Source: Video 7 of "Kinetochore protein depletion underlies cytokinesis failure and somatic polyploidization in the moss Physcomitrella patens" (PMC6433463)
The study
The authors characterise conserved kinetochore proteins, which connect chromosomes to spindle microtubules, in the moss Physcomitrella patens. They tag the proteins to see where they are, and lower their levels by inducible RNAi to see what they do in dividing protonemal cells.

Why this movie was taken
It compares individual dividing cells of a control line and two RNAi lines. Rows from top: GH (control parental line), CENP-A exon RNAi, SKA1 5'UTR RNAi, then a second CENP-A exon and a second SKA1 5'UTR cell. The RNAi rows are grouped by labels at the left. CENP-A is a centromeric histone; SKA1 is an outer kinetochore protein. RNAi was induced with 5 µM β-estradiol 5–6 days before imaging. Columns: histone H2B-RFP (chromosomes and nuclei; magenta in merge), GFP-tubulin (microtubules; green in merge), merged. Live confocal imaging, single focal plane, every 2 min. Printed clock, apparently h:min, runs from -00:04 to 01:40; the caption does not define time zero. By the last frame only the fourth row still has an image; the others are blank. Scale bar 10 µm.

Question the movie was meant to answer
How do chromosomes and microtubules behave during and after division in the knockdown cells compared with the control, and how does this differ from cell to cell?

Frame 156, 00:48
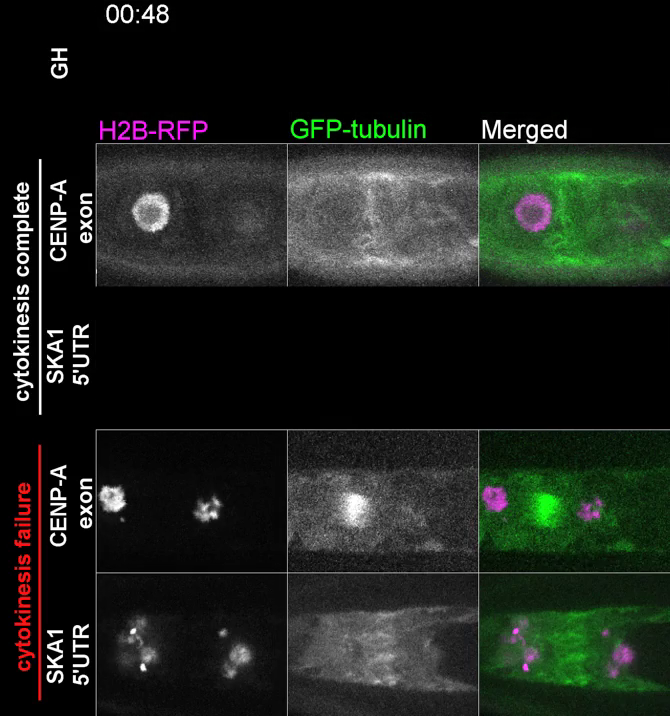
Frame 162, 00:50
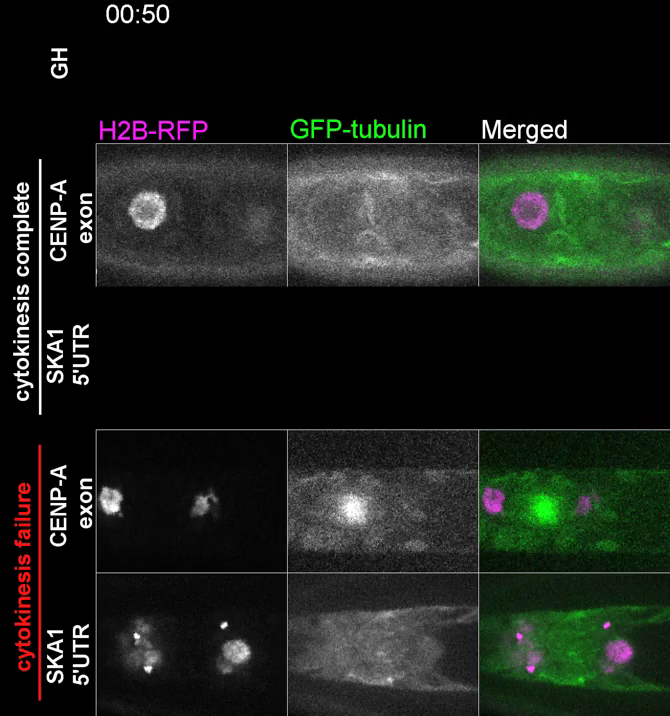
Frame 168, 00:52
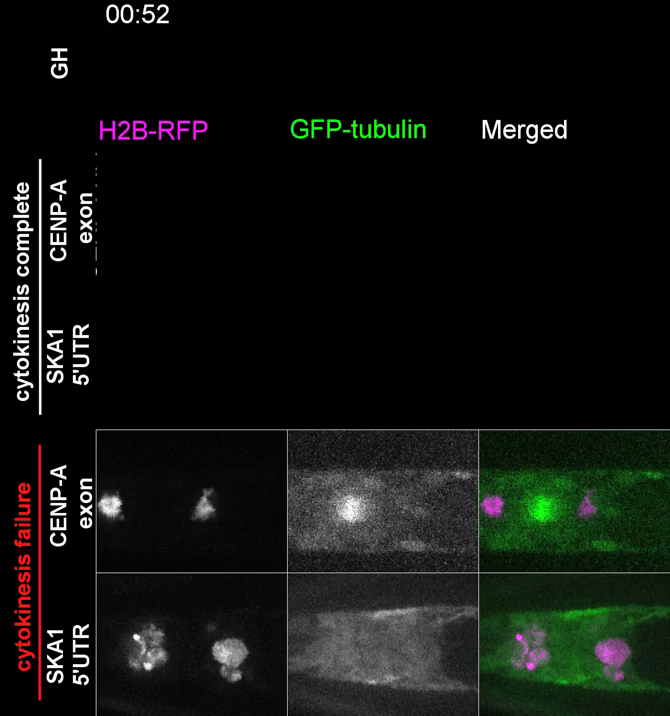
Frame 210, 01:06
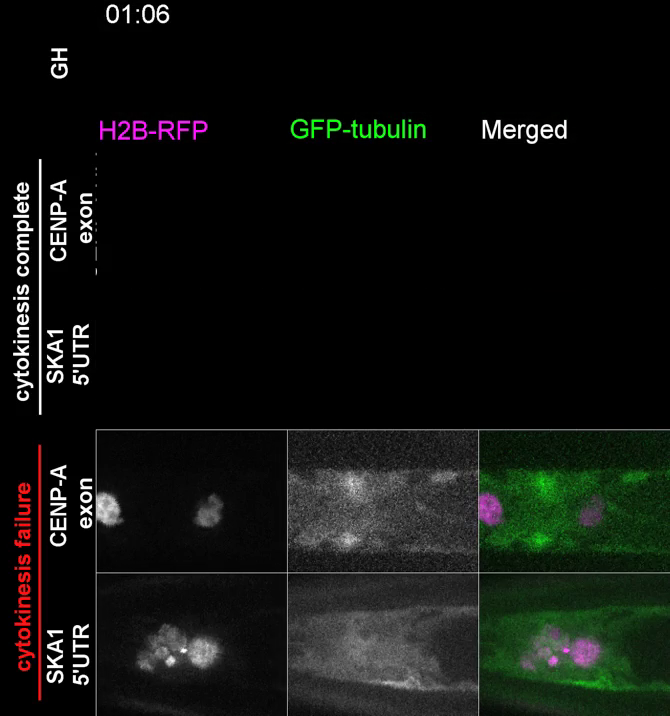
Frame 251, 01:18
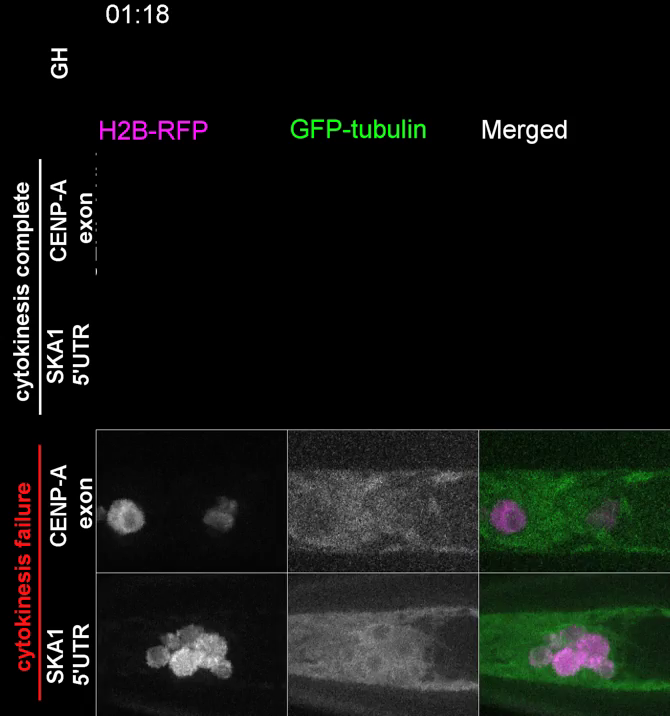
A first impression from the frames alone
Arrays reach or approach the side walls and clear, yet the nuclei later come together. Seen: the CENP-A cell's tubulin mass fades, spreads across the cell at about 01:00 and becomes two wall-side foci by 01:02-01:06, as the control's phragmoplast does. Its nuclei later abut (01:40). The SKA1 cell has a cell-wide array at 00:48 and wall-side tubulin afterwards, but its nuclei touch by 01:06. Inference: microtubule expansion may be separable from making or keeping a plate, so cytokinesis failure here need not be a simple failure of phragmoplast expansion. No plate marker is present, and a partial plate with a gap is possible.

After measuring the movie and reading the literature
Late microtubule spreading in failed moss divisions
In one moss cell that failed to divide, and less clearly in a second, the stalled central microtubule array later shifted to the side walls as in a normal division, only 30-45 minutes late, and the daughter nuclei still came together.

What is missing comes first. The cells in this movie carry no plate marker and were imaged in one plane, so neither a ring nor the absence of a plate can be proved here. The one failing cell with a plate marker (Video 8) did not show discrete wall foci.

A plant cell divides by building a wall from the inside out: the phragmoplast forms between daughter nuclei, clears from the middle and spreads to the side walls. The source paper reports that moss cells with persistent lagging chromosomes make no plate visible with FM4-64 and end with their nuclei together. It leaves open whether expansion, plate formation or both are inhibited.

The first reader's observation holds in this movie, clearly in one cell and less so in the other. In the failing CENP-A cell, central tubulin falls from 159 to 85 between 0:58 and 1:06 while the wall bands at the same position reach 160 and 134. Averaged over 1:02-1:06 both exceed every other position tested (139 against at most 81; 118 against at most 83). The centre is not wholly clear, and the lower focus is brief. In the failing SKA1 cell a cell-wide array at 0:46-0:48 gives way to bands at both walls, but the lower band was already raised, it later drifts, and the background rises. Three of three completing cells make the change at 14-18 minutes, so these two are 30-45 minutes late. The nuclei come together across the former midzone in both.

Across movies the count is modest: of five severe cells, one clear, one weak, one ambiguous (Video 6 CENP-X), one without foci (Video 8), one not followed long enough.

The inference is therefore partly supported. Outward redistribution can occur in a cell that fails, so failure there is not a simple absence of microtubule spread. Cause and mechanism are untested. The main rival is a remnant dissolving into cortical microtubules, especially in the SKA1 cell.

I found no description of this step in the paper, and Figure 2B jumps over it (0:32 to 1:18). The general idea is known: moss lacking SABRE expands its phragmoplast normally, then fails at plate maturation. What remains new is a late sweep after a long stall, in two cells. Z-stacks of tubulin with a plate marker through 0:45-1:15 would decide it.

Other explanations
1. The remnant dissolves and tubulin regrows as cortical interphase microtubules, with no ring (about 30%; the leading rival for SKA1). For: long wall-hugging bands, lower band raised early, Video 8 network without foci. Against: CENP-A foci compact, confined to the midzone position and transient.
2. Focus, drift, plastids or scaling make it look so (about 10%; mostly SKA1, where background rises from 26 to 39). Against for CENP-A: background steady at 28-29, foci fixed while plastid-like objects move.
Separate question, the plate's state in these cells: never formed is favoured (about 75%, from Video 8 and the text); partial, fenestrated or lost about 20% (no marker here, FM4-64 bleaches); complete plate with nuclei overlapping only in projection under 5% (the CENP-A nucleus ends about 67 px beyond the former midzone).

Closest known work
PMC7987345 (opened, passages; nearest outside the source): moss delta-sabre, where phragmoplast expansion is normal until the side wall and cytokinesis then fails at plate maturation. Same: microtubule expansion separable from a successful plate in moss. Differs: no lagging chromosomes or long stall; brown deposits or lysis. Left as new: late outward redistribution after a long stall in 2 kinetochore-depleted cells.
PMC6433463 (opened; source): same cells, no plate, nuclei unite; the late step is not described in the parts read.
PMC13323771 (opened, passages): Arabidopsis; impaired vesicle trafficking perturbs expansion, so it argues for coupling and against the separability reading.
PMC11074315 (abstract only): Arabidopsis alpha-Aurora mutant, belated disk-to-ring change; same delay, different cause.
PMC3875731 (moss MAP65): tried, not available. De Keijzer 2017 known only as cited in the source.

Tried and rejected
Plastid, drift and scaling explanations rejected for the CENP-A foci, not fully for SKA1 (background rise; band drift). The per-frame-normalised kymograph was not used as sole evidence, because it inflates dim late frames. The image-registration drift estimate was too noisy. Searches for a clean repeat in Videos 5, 6, 8 and 9 did not find one. Nine literature searches found no report of late expansion in kinetochore-depleted cells, within open papers only.

